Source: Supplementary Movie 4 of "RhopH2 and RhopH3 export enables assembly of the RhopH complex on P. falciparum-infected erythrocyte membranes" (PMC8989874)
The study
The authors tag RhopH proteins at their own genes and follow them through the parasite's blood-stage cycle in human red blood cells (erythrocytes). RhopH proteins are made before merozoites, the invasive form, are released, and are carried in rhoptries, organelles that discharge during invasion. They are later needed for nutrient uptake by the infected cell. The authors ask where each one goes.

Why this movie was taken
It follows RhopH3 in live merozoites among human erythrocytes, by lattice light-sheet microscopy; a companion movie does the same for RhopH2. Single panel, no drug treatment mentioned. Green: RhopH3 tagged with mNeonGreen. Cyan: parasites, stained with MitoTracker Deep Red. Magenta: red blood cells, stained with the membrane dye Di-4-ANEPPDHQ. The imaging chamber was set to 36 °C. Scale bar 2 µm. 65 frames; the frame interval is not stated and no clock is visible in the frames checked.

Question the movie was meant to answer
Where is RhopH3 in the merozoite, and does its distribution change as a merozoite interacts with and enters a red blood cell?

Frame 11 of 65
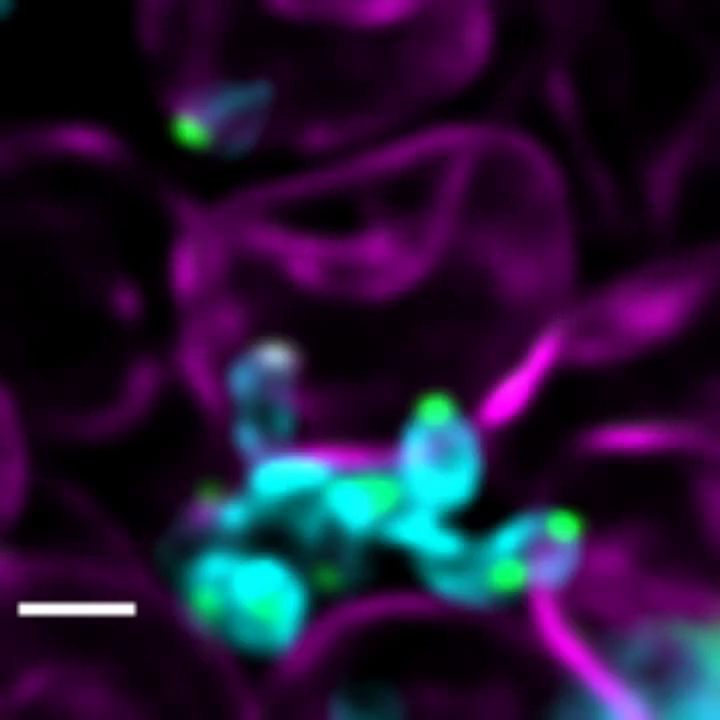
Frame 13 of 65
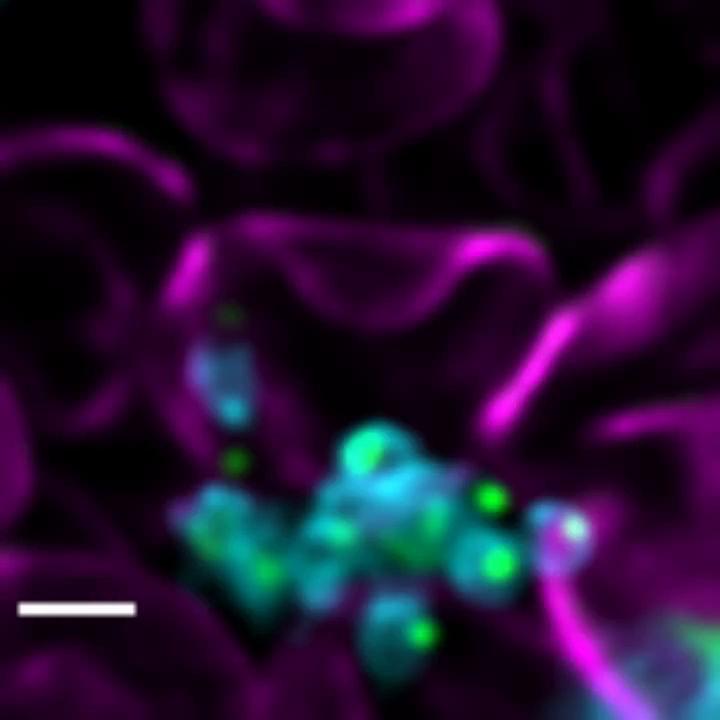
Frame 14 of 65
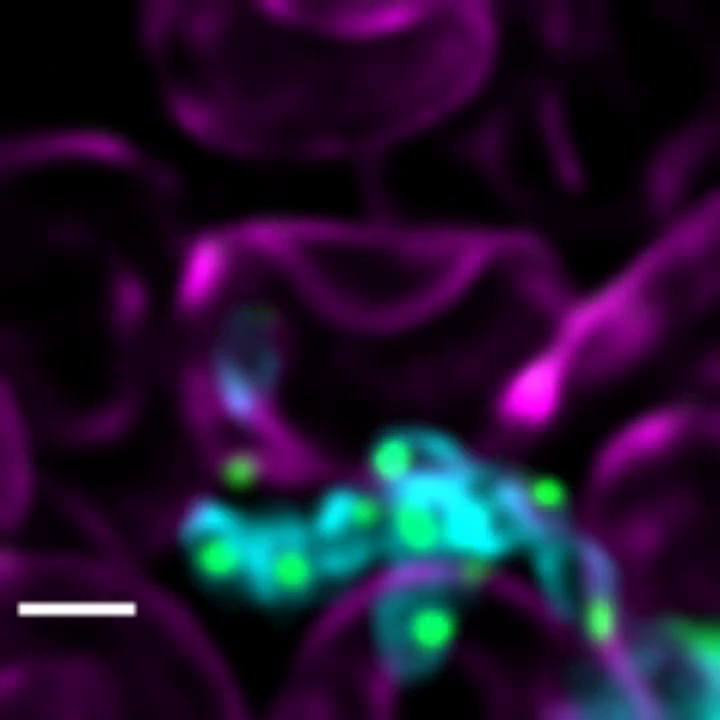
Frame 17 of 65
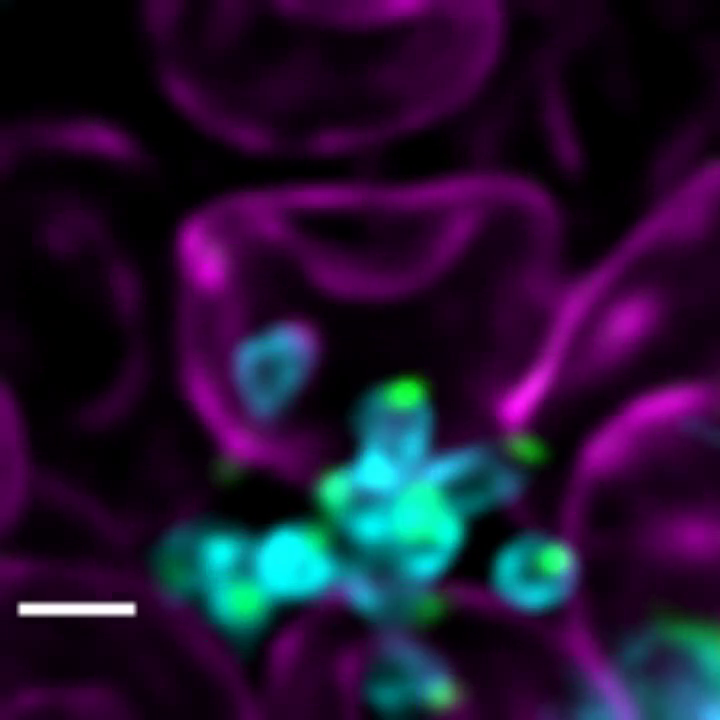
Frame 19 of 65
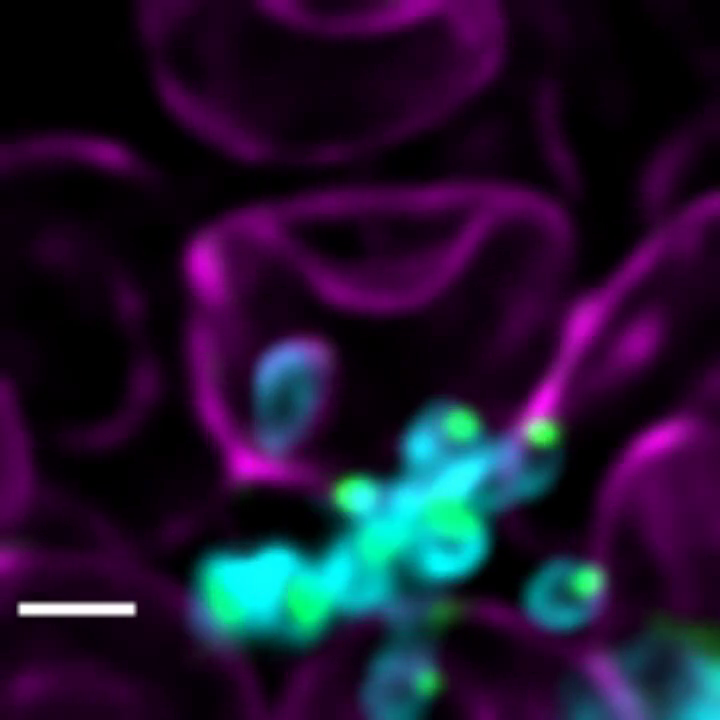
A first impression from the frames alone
RhopH3 falls steeply during entry but a compact remnant outlasts internalisation. Seen: the bright apical RhopH3 spot in frame 11 is much weaker by frame 13 while the body is still moving in. A faint compact remnant is visible in frame 15 and, per the notes, last in frame 23. Packed spots in merozoites outside persist. Inference: most of the rhoptry-bulb RhopH3 leaves before the vacuole seals, and a small pool leaves later. The lack of RhopH3 spreading far into the host fits confinement to the nascent vacuole, but membrane dye around the parasite could hide it. Focus changes could distort the timing.

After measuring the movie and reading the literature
Malaria invasion protein's bright spot fades during entry
In the one malaria parasite followed into a red blood cell, the bright RhopH3 spot at its tip dims about five- to nine-fold and a faint compact spot lingers for a few frames, but 3 of 23 spots outside the cell stayed as dim for as long, so this view cannot give the amount or timing of protein release.

What could not be tested comes first. There is one RhopH3 invasion, shown as a processed view without summed volume or junction marker, so neither the amount released nor its timing against vacuole closure can be measured. The one control that could be run weakens the finding: 3 of 23 spots outside the host cell stayed as dim, for as long, as the spot at issue.

RhopH3 is packed in the rhoptries, and the tagged protein appears as one bright spot at the merozoite's leading tip. In this parasite (1 of 1) the spot dims. After removing overlap with the two dyes, its summed green is 592 in frame 9, 293 in frame 11, 105 in frame 13 and 63-90 in frames 14-16. The fall starts before the frame 11 named by the reader. The parasite stain does not fall with it at first, and some outside spots stay bright to late frames, so bleaching is unlikely.

A compact remnant is present in 5 of 5 frames from 12 to 16, above what bare host membrane gives 99.9% of the time, and its width does not grow. From frame 17 to 23 it exceeds bare membrane in only 2 of 7 frames and has no peak in two. The reader's 'last in frame 23' is therefore uncertain. After frame 24 the display is clipped over the parasite.

Depth is the main rival. A dot just outside the cell drops about eight- to tenfold between frames 15 and 18 and reads 255 again at frame 22. The tip spot stays below 27% of its start for frames 12-23, longer than in 20 of 23 outside tracks but not all. I still favour real discharge, at about 60%, mainly because it agrees with the paper.

The companion RhopH2 movie, one event of another protein, shows a saturated spot that persists while host membrane wraps the parasite and then collapses.

The source paper already gives the biology: RhopH2 and RhopH3 stay at the tip throughout invasion and are released into the nascent vacuole. Fig 2b shows a compact spot at 33 seconds and a weaker crescent at 4:43; Supplementary Fig 4 shows a compact spot at mid and late entry, scattered when complete. These put the loss later than the reader does. The nearest outside study, PMC8206130, shows the bulb protein RON3 moving to the vacuole membrane during entry. Only a two-step timing would be new, and it is not shown here. Low interest.

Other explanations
1. The spot tilts or moves out of the displayed plane, giving much or all of the fall: about 35%. For: 3 of 23 outside tracks match the length of the low run; the nearby dot falls about 8-10-fold and returns (its identity across frames 18-19 is by proximity only); the view looks like a thin slice; Fig 2b. Against: 20 of 23 tracks recover sooner; no recovery at frames 15 and 17 when the body is bright.
2. The late remnant (frames 17-23) is membrane-dye or cyan residue: about 60% for those frames. For: only 2 of 7 frames exceed bare membrane, and mNeonGreen and the dye were excited together at 488 nm. Against: frames 19 and 23. In frames 12-16 bleed-through alone does not explain it.
3. Bleaching: under 3%. Late outside tracks still have medians of 571 (frames 46-63) and 361 (frames 53-65), although a looser box search gave 38-612.
4. Display clipping: not at the tip in frames 9-23; it blocks reading after frame 24.

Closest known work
PMC8989874 (source, opened): same protein, movie and fate; lacks a frame-by-frame fall. PMC8206130 (opened by search terms): nearest outside paper; lattice light-sheet of mNeonGreen-RON3, a rhoptry bulb protein, redistributed to the vacuole membrane as the parasite invaginates the host. Same kind of event and method, different protein; no residual pool in the passages read; cites RAP1 in fixed cells. PMC7840181 (opened by search terms): RhopH complex deposited in the vacuole upon invasion; biochemical, no live timing. PMC5365315 (opened by search terms): cites RhopH release during invasion and sequential release of rhoptry neck and bulb. Left as new: only a two-step timing, unproven here.

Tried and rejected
Green crescent in frames 24-32: on clipped blue pixels. Bright apex in frames 33-46: blue clipped, RhopH3 not separable. Matching Fig 2b to Movie 4 by eye: not established. First Movie 3 sum: box missed the parasite after frame 16; remeasured in a check. First control tracking: included the scale bar and merged duplicate tracks, so replaced by one-to-one linking. My earlier statement that attached outside spots keep 300-500: too clean, that search ranged 38-612. Green dot behind the parasite in frames 13-16 as shed RhopH3: a similar dot persists to the end; identity unknown.

